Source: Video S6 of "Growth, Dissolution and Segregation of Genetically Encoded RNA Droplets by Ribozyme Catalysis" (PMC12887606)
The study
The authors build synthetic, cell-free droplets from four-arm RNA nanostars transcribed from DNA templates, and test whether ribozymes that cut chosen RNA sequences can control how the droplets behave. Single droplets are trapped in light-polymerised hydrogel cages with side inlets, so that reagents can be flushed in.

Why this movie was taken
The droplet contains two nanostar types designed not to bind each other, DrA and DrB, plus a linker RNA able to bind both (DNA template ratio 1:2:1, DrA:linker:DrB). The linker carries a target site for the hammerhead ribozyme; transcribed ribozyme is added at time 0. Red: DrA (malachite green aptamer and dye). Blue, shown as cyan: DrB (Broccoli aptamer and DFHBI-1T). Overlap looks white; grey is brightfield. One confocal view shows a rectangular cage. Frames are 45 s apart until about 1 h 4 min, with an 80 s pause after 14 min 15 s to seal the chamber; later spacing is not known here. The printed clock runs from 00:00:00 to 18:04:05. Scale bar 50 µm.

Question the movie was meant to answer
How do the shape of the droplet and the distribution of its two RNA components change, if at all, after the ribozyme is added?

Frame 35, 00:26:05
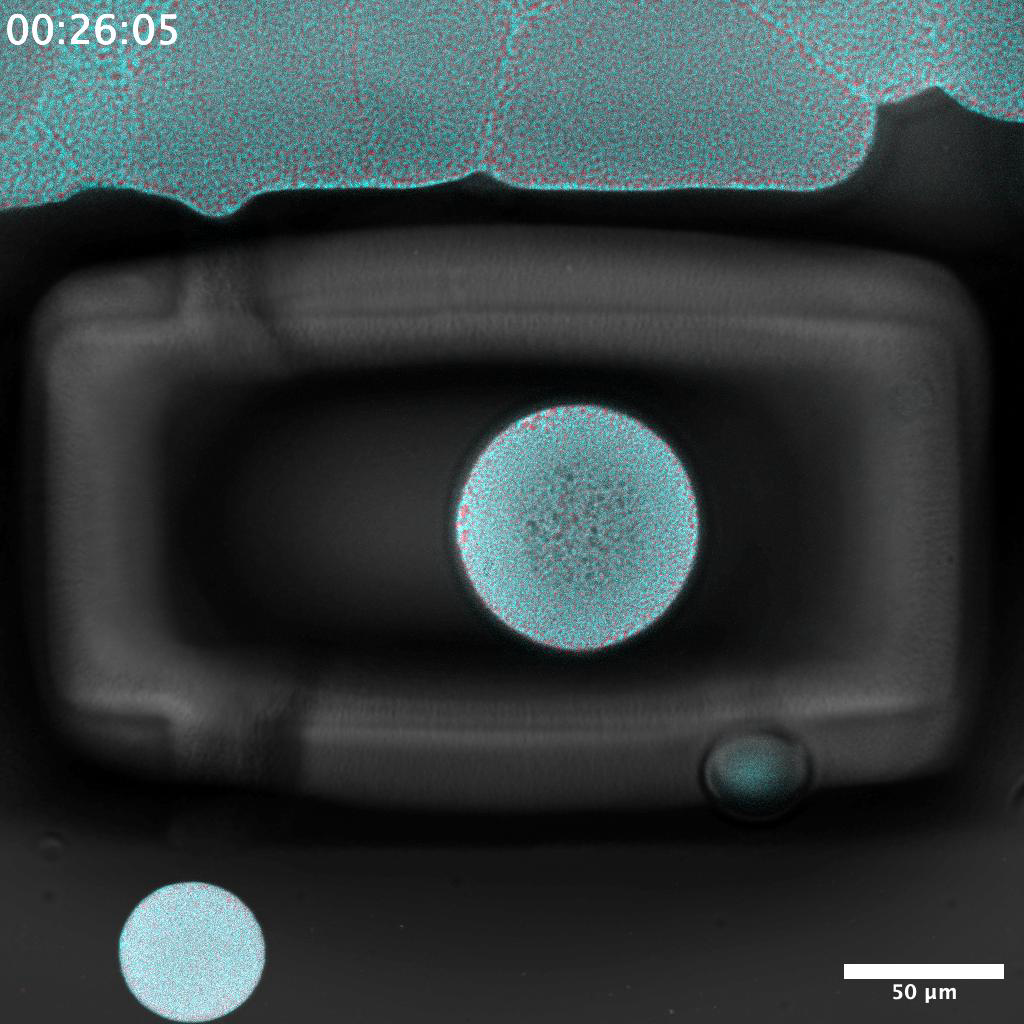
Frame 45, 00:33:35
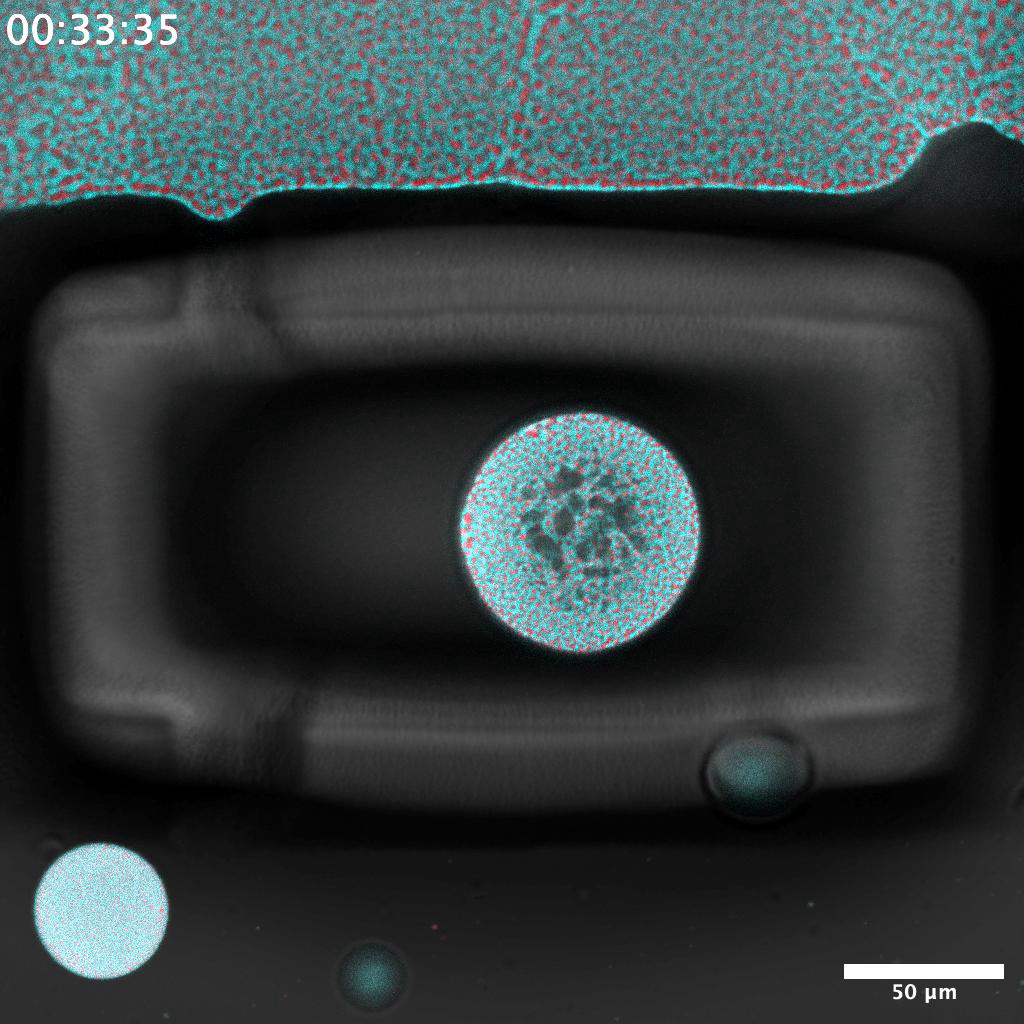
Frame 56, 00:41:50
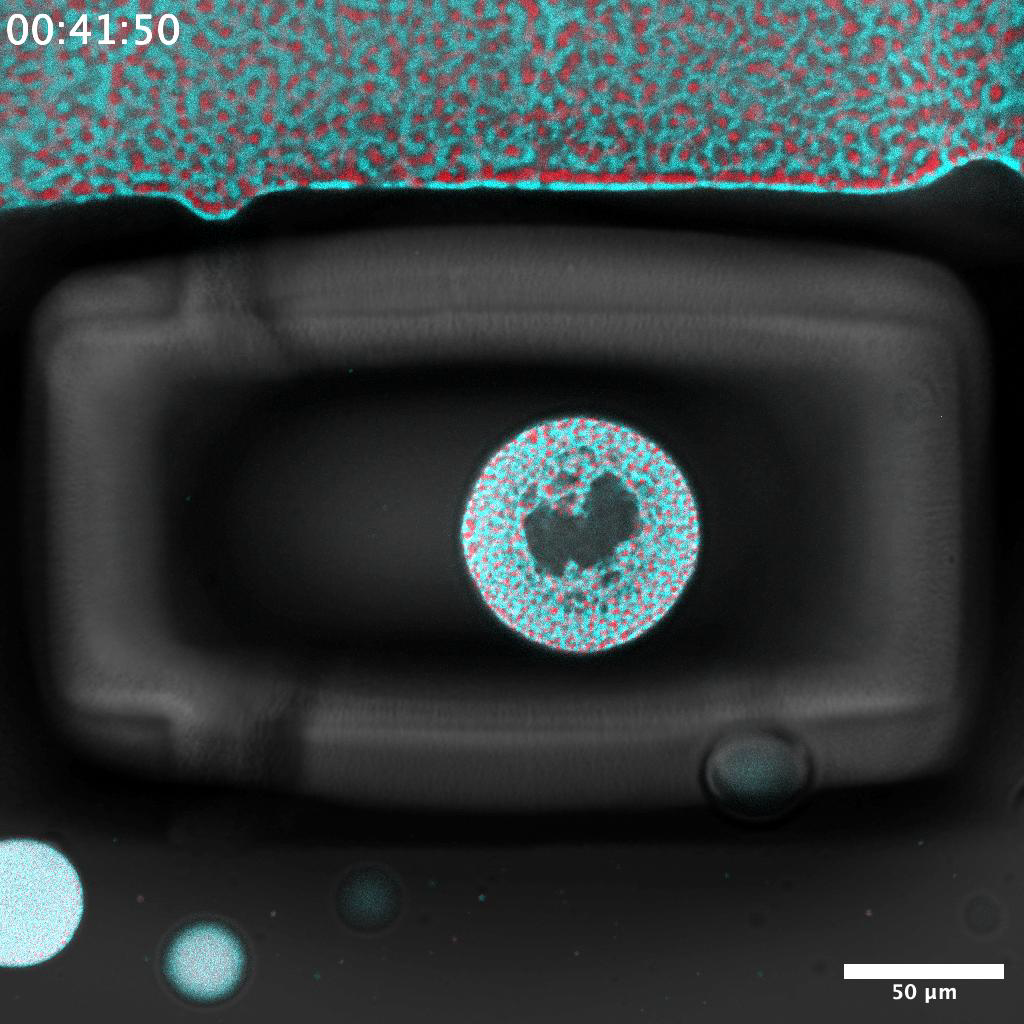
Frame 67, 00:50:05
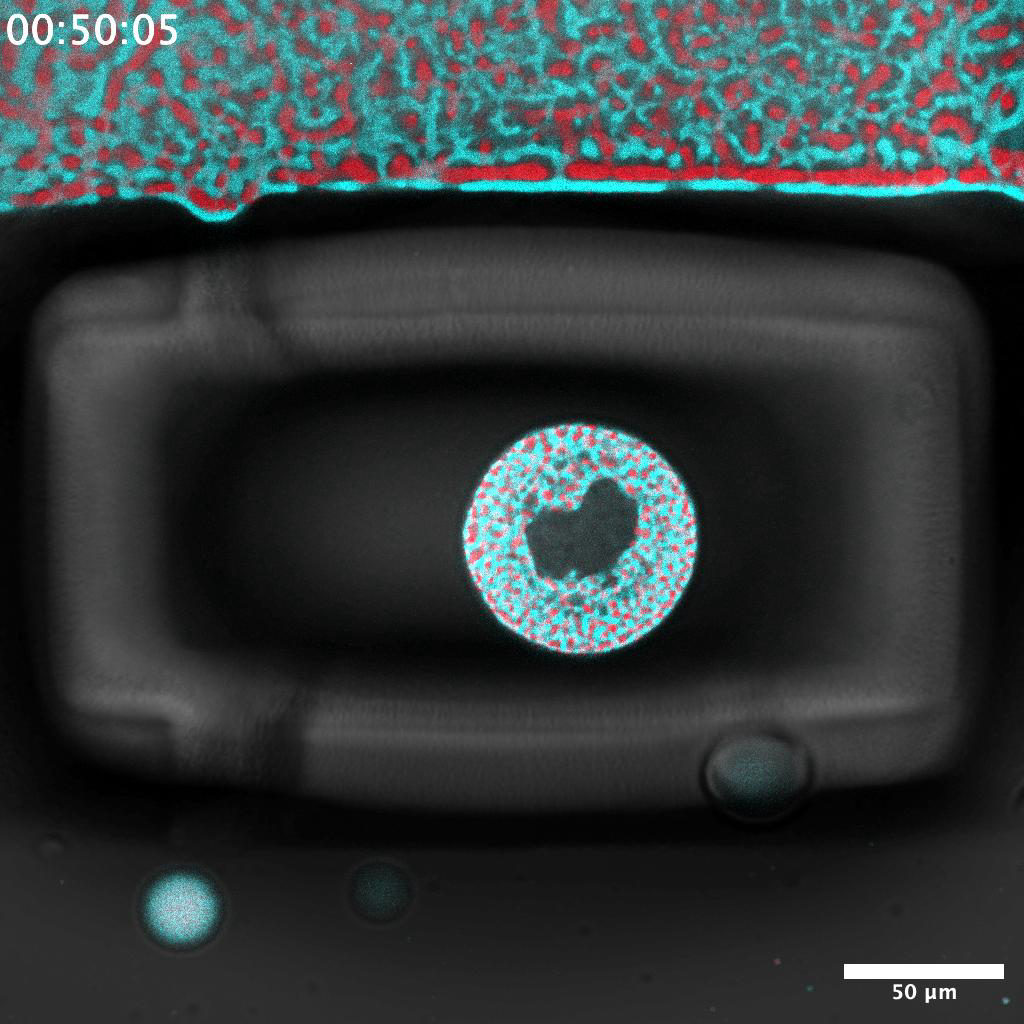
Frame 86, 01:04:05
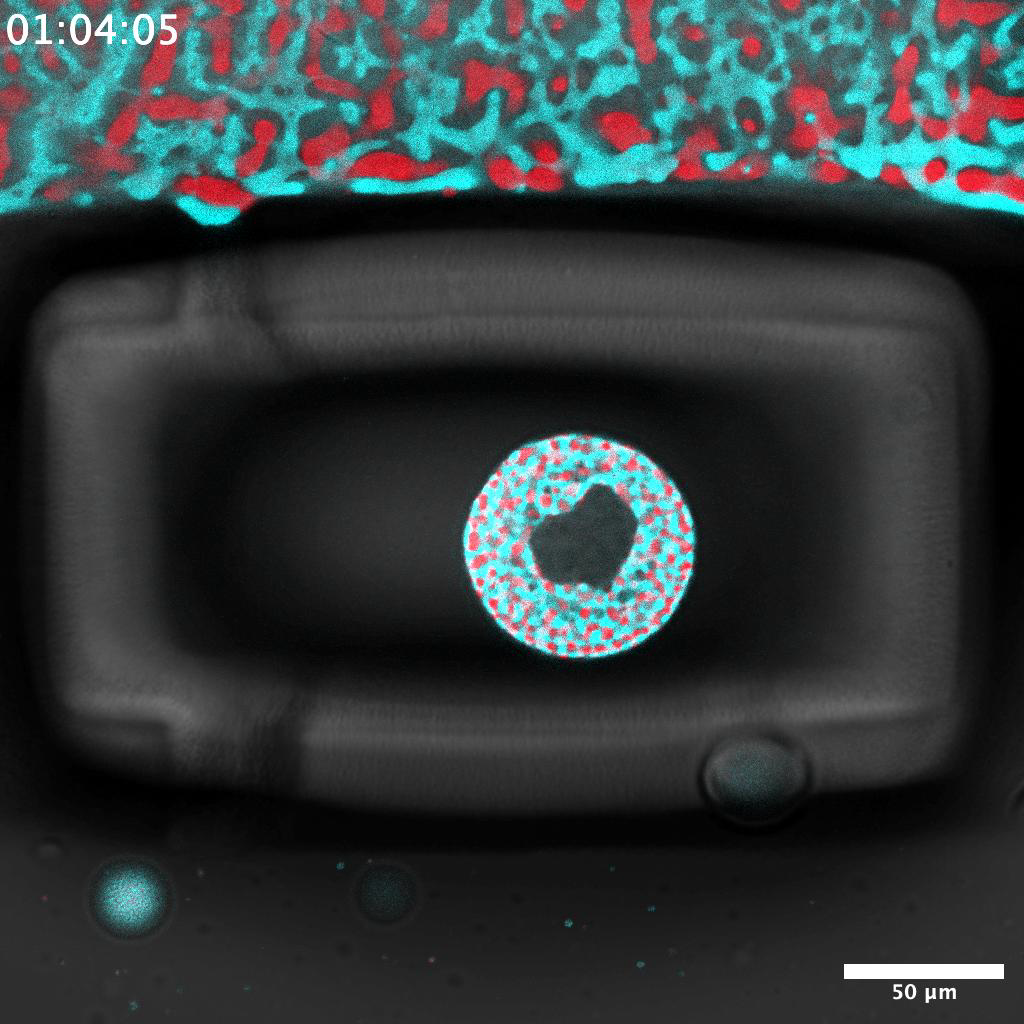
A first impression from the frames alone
Solvent gaps open only at the droplet centre, just as swelling stops, then merge into a cavity that later refills. The frames show demixing first near the rim. At about 24-26 min, when the outer diameter stops growing near 76 µm, irregular sharp-edged dim gaps appear only in the central zone. RNA strands between them break and one lobed cavity remains by about 42 min. It rounds with almost no area change to 64 min, then shrinks and is gone by about 6 h 14 min. The outer annulus never forms comparable gaps at that stage. Inference: a swollen, partly cut network may begin to condense while an outer shell fixes the droplet size, so the middle is put under tension and cavitates, as in viscoelastic phase separation. Osmotic inflation by trapped cut linker, or a dome lifted off the floor, are alternatives. The background does not predict a central, temporary cavity in a demixing droplet.

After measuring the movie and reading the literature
Cut RNA droplet opens a temporary central hole
In one droplet, after a ribozyme was added to cut the RNA linker, dark gaps opened in the middle, merged into one hole and closed again hours later; the authors already report this hole, and why it opens remains untested.

What remains untested comes first. There is no z-stack, no measure of stiffness and no second movie of this construct, so why the hole opens cannot be settled here. Everything below is one droplet.

That droplet is a network of two RNA nanostars joined by a cleavable linker. After ribozyme is added it swells from 64 to 73 µm by about 16 min, near chamber sealing, then hardly changes for ten minutes. The middle meanwhile dims while the rim holds. From about 23 min sharp gaps appear in the middle. Both RNAs dim together there, whereas farther out the two colours separate. Strands between gaps break, one lobed hole of about 560 µm² exists by 42.6 min, and it reaches 685 µm² at 61 min. It closes by about 6.2-6.6 h. The first reader's description holds, with two corrections: main swelling stopped some eight minutes before the gaps, and the hole still grew 12-23 % while rounding. It is also not proved empty: a faint green excess remains.

Texture tracking, checked against a synthetic field, shows the inner zone moving outward in 12 of 12 steps from 24.6 to 42.6 min. The outer zone moves inward in only 2 of 6 steps while gaps first open, then in 6 of 6 and 10 of 10. So a contracting shell did not start the gaps, though contraction accompanies the later growth. Motion differs between quadrants, and no baseline before the gaps could be measured. The falling diameter argues against simple inflation by trapped fragments, the mechanism proposed for enzyme-cut DNA nanostar droplets, which tend to swell. Expulsion of solvent with an outer zone that keeps the outline nearly fixed fits best, at about even odds; tearing under tension is an inference. Rim-first cleavage with RNA migration remains a serious rival because thinning precedes the gaps.

The neighbouring uncaged mass formed scattered gaps, not one cavity. Round vacuoles occur in 3 of 4 single-component ribozyme movies and not in sampled frames of the ribozyme-free one. Stills show a dark centre in both hammerhead rows and in the RNase H row, and in none of four uncut control rows. Uncut mixed droplets ageing for days demix finely without a central hole.

The event itself is not new: the paper cites this movie for 'vacuole formation in the center of the droplet', and Figure 4b shows this droplet. What is added is a measured sequence and a radial motion pattern in one droplet.

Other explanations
1. Delayed, rim-first cleavage and migration of RNA to the condensed rim, without tension, 22 %. For: centre dims before any gap while the rim holds; rim does not contract at gap onset; labelled hairpin ribozyme enters from the rim (paper; a different ribozyme). Against: coherent outward displacement of recognisable texture.
2. Osmotic inflation by trapped linker fragments, 18 %. For: known route in DNA nanostar droplets; in the first window all motion is outward or zero, as inflation would give. Against: those droplets tend to swell as the vacuole grows, whereas here diameter falls; hole stays lobed for 20-30 min.
3. Dome or hole open to the chamber floor, 8 %. For: single plane, no z. Against: starts as many scattered gaps. Not excluded.
4. Focus, bleaching or display artefact, 2 %. Against: sharp gaps in both channels while nearby texture sharpens; authors show the hole in a second droplet.

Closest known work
Nearest: PMC12887606 (source, opened): same event, same movie, reported as central vacuole formation. Left as new: only the measured sequence and radial motion in one droplet.
PMC10275875 (opened at passages): vacuoles in DNA nanostar droplets cut by restriction enzyme. Same: nanostar liquid, cleavage-made, transient. Differs: one component, linear growth, popping, droplet swells, osmotic model.
PMC11350047 (opened at passages): linker-cut two-species DNA droplets demix and divide; passages returned describe no central hole.
PMC13680278 (opened at passages): long-lived vacuoles in mutated RNA nanostar droplets.
PMC11289419 and PMC13157489: abstracts only (orthogonal RNA nanostars; viscoelastic phase separation in polymer membranes).

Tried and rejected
Single cavity in the large uncaged mass: not found, scattered gaps instead, so no claim is made beyond the trapped droplet. First motion estimate had the same signs but kept frame jitter; replaced by a check (a check crashed at the image edge). Pre-gap motion baseline: failed for lack of texture. Claim that the hole is RNA-free: dropped, residual green excess remains. RNA mass balance: not attempted, display is processed and saturated, and brightness drops across the sealing pause; an in-plane area match (3510 µm² RNA area at 63 min against 3500 at start) is one plane only, and the same arithmetic in volume does not close (shell about 191,000 µm³ against 156,000 at start if spherical), so it is not used as support. Claim that a contracting shell starts the gaps: rejected by a check.

